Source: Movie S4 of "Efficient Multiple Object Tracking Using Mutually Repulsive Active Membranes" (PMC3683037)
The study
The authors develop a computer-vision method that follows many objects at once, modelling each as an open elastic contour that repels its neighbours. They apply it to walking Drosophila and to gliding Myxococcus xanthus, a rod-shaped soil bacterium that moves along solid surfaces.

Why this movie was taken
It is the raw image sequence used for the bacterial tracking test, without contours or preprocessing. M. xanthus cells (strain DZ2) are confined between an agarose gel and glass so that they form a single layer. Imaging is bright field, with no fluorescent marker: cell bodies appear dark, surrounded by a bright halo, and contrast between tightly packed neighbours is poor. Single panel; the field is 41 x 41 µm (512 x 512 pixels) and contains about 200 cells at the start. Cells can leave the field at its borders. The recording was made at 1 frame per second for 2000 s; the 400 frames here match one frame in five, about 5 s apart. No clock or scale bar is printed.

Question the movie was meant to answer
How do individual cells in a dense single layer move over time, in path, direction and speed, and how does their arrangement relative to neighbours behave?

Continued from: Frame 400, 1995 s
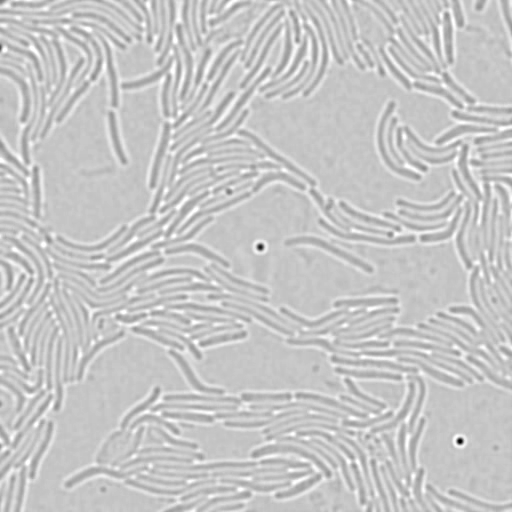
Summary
*M. xanthus* rods propel themselves along their long axis, and contact bends, guides and aligns their flexible bodies. Gliding motors, pili, slime and polarity switching are known from other work; none is visible here. At 0 s the cells already lay in aligned rafts separated by gaps. Throughout, active rods slid at about 1-4 µm/min, often opposite to their neighbours (550, 1105 s), so rafts shared an axis but not a direction.

Cells left one flank, crossed or bent onto another and aligned there (350-520 s), and bridges formed and broke (885-1430 s). Bent rods straightened when released (935, 1995 s). Several rods retraced their paths without turning around: a projecting cell from 370 s, a file's lead rod from 690 s, a rod beside the isolated cell from about 955 s, and others near 1435 and 1930 s. One curved rod at the left-hand gap shuttled between two rafts, switching direction near 410, 725 and 1070 s. From 1515 to 1895 s, sliding rods removed orientation boundaries and built a broad array at lower left. Local order therefore persisted while membership changed and the gaps were reshaped.

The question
The movie answers this largely. It clearly shows that cells move lengthwise and intermittently along neighbours' flanks, at different speeds and in opposed directions (550, 1105 s), while some barely move. Arrangement is also clear: alignment is local and lasting, whereas contacts and membership turn over (compare 0, 935 and 1995 s).

Reversals are well supported in the cells followed continuously, because runs of 3-4 µm each way at steady speed are hard to explain by recoil or pushing; the pole switch itself is unseen. The curved rod's turns came 5-6 min apart, shorter than the roughly 12 min period of a published model, and contact is reported to change reversal frequency (PMC10803039). One cell cannot give a rate. My speeds come from selected, visible cells, and poor contrast within rafts and exits at the borders prevent a population-wide account.

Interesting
1. A rod at the lower raft's left end lost its shape: its free pole bulged between 560 and 565 s, the cell was a pale spindle by 700 s and a sac about 3-4 µm long by 1245 s, still there at 1995 s. Similar pale bodies lay in the upper and bottom rafts from 0 s. Confident it was a cell, unsure of the cause; wall failure at the pole is a guess. Film with membrane, wall and viability dyes.

2. The isolated cell glided about 1.4 µm, ever more slowly, stopped by about 800 s and stayed fixed to 1995 s. Confident it stalled; the cause (inactive motors, strong adhesion or missing contact) is a guess. Image labelled AglZ and MglA, and compare pilus and gliding mutants.

3. Successive cells left by the same exits (520-700, 1640, 1810 s). This could be slime-following, but flank guidance fits equally well; low confidence. Label slime with fluorescent lectin and test whether cells choose trails where no flank guides them.

